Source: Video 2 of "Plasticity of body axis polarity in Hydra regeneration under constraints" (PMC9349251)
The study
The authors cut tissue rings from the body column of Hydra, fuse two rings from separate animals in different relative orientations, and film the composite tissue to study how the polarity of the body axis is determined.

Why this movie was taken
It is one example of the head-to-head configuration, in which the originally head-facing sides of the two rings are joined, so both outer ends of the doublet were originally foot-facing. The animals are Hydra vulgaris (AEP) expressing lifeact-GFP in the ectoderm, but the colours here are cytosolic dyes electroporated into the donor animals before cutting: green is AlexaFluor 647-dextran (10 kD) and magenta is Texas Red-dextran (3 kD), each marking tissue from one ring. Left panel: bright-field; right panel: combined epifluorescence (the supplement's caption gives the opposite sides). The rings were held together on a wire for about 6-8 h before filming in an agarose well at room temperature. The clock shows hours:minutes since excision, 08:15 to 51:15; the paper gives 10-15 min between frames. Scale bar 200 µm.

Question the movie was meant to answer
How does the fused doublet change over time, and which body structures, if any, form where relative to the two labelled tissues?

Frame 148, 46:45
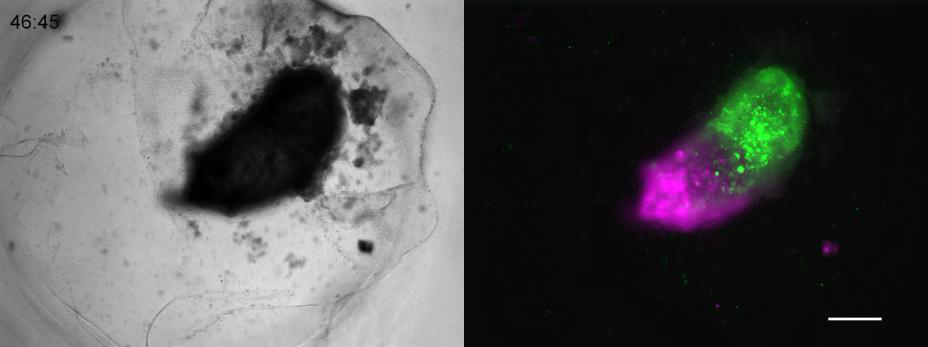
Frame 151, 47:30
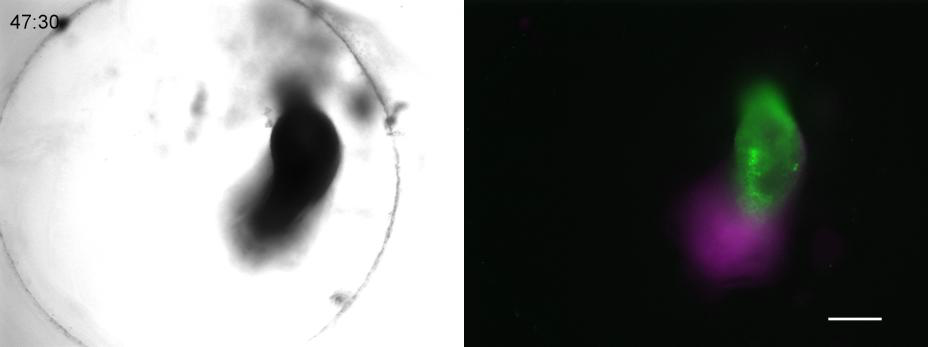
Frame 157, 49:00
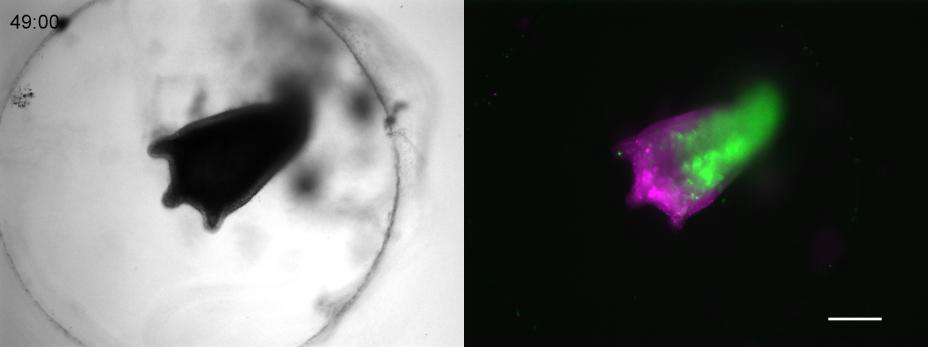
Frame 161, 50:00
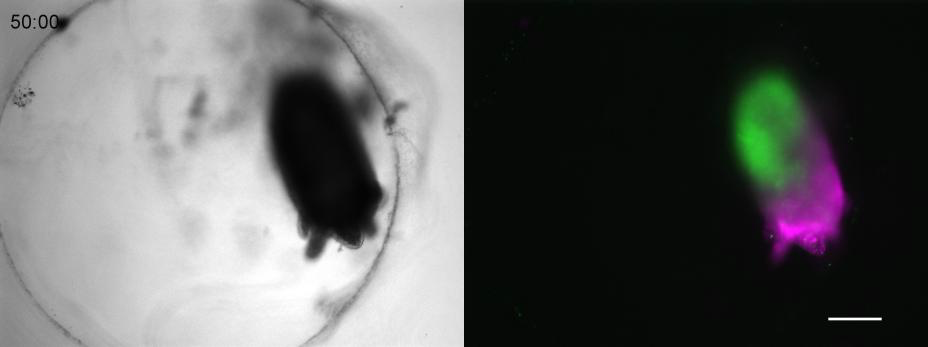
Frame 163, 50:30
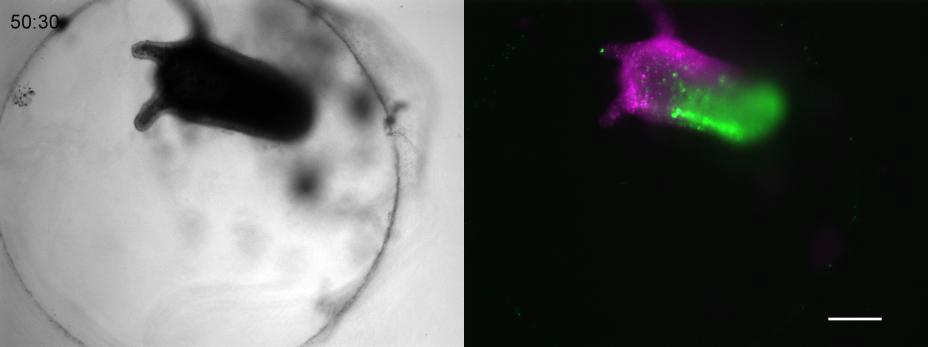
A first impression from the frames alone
A single head forms at an outer end instead of at the doubly head-facing junction. Seen: a tentacle whorl forms in Texas Red tissue away from the graft border, with no head visible at the border or in AlexaFluor 647 tissue by 51:15. Established: excised Hydra tissue normally remakes its head at its originally head-facing side. Inference: only the Texas Red ring reversed, although both joined edges had head-forming bias, giving one unified axis. It is unexplained why the junction did not win and what broke the symmetry between two nominally equivalent rings: ring size, original height along the body, injury, or chance. The AlexaFluor 647 end may already have held a foot.

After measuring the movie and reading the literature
Head grows from the former foot end
When two Hydra tissue rings were joined by their head-facing sides, this one doublet grew its only visible head at an outer, originally foot-facing end instead of at the join, which is what the source paper published the movie to show and had already counted in 45 of 145 such doublets.

A Hydra ring left alone remakes its head on its formerly head-facing side. Here two rings were joined by those sides, so memory alone predicts a head at the join. In this one doublet the only visible head appears at the outer end of the Texas Red ring. That this end had faced the foot is the authors' record; the dyes cannot show it.

The Texas Red end turns angular at about 44:45, buds are clear by 46:15-46:45, and several tentacles surround it from 48:15. The tentacles carry Texas Red and almost no AlexaFluor 647. In three of four measured frames the red share falls from 0.86 in the head fifth to 0.15-0.18 at the far end; frame 154 gave a low 0.36 to 0.15, probably a masking fault that I did not check. A head at the join should carry both dyes, as in Movie 1. By eye no lasting protrusion forms at the join, but outline solidity did not settle this, and rotation and a clock gap leave room for a brief one.

The other end looks foot-like first: in frames 104-129 it is narrow and its median step is 6 px against 52 px. Later its step rises to 30 px, so firm attachment is not shown. Whether it steered the head is untested.

Of five other movies opened, two show a head on an originally foot-facing edge: Movie 8 (head-to-head) and Movie 4 (anti-oriented head-to-foot). Movies 1 and 9, both head-to-head, make middle heads, and the oriented control, Movie 3, does not reverse. Movie 4's reversed head lies in AlexaFluor 647 tissue, so Texas Red is not required.

None of this is new. The movie's caption states it, Fig. 1D shows these frames, and the text counts 45 of 145 edge heads, 85 middle heads and 11 with both. Ring size does not predict outcome (Fig. S3), source height is examined (Fig. S4), and a wire at the join gives 24 of 28 middle heads against 96 of 145 without it. The authors propose that sealed edges bearing an aster-like actin defect compete with a join that lacks one. Against that as a sufficient cause, most doublets still use the join, and the authors say so.

Which end wins stays open. Source height is a candidate, since the upper ring won 36 of 36 foot-to-foot doublets, but this sample's heights are not given. The nearest other paper I opened, PMC8872179, reports folded strips that keep polarity. The observation is sound, the reading right, and both are in the source paper.

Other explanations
1. Mis-mounted doublet. For: the dyes cannot reveal orientation. Against: bent marker wires, 45/145 recurrence, Movie 8. About 0.04.
2. Really a border head displaced to the tip (middle head, one foot; Fig. S2iii). For: the border is oblique in some frames, green puncta reach under the head, and frame 154's share is low. Against: 3 of 4 measured frames give 0.86 red in the head fifth and the tentacles are Texas Red. About 0.01.
3. Ring size. Against: near-equal areas and no correlation in Fig. S3, N=114. About 0.05 as selector.
4. Original height along the body as selector of the end. For: the upper ring won 36/36 single-head foot-to-foot doublets; edge heads look somewhat commoner in non-symmetric than symmetric doublets by bar height (Fig. S4B). Against: the paper says position is masked in this configuration; height unknown here. About 0.3, untested.
5. Early foot-like state at the other end steering the head. For: narrow and nearly stationary before tentacle corners. Against: later tip steps rise to 29.6 px, no marker, one sample; an unseen head organizer could come first. About 0.15.
6. Dye effect. Against: in Movie 4 the reversed head is in the green, AlexaFluor 647 tissue. About 0.02.
Causes 3-6 may combine.

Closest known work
PMC9349251 (the source; opened): same sample, same reading, with counts. Nothing in the finding is left as new; only the reader's open question about the selector remains, and the paper leaves that open too.
PMC8872179 (opened, passages around search words): folded strips whose opposite-polarity ends adhere; the same idea of frustrated polarity, but those tissues keep their original polarity. It also says the group had recently shown ring grafts expose plasticity of polarity.
PMC11740953 and PMC11925399 (search openings only, not opened): actin defects and head formation in compressed or fragment tissue.
Older work (Wilby & Webster 1970; Marcum et al. 1977) was seen only as titles in a reference list and not read.

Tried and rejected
Duplicate frames: none. Saturation or focus as source of the head: rejected. Unequal rings: areas near equal. Outline solidity as a test for a border bulge: inconclusive, because its positive case (Movie 1) is clipped by the image edge and not detected at its early, visible stage. Slow head as a mark of reversal: rejected, since reversed Movie 4 has tentacles by 21:15 and reversed Movie 8 by about 26:00-28:30. First solidity run failed on a library attribute and was rerun. Four literature searches gave nothing closer than the source.

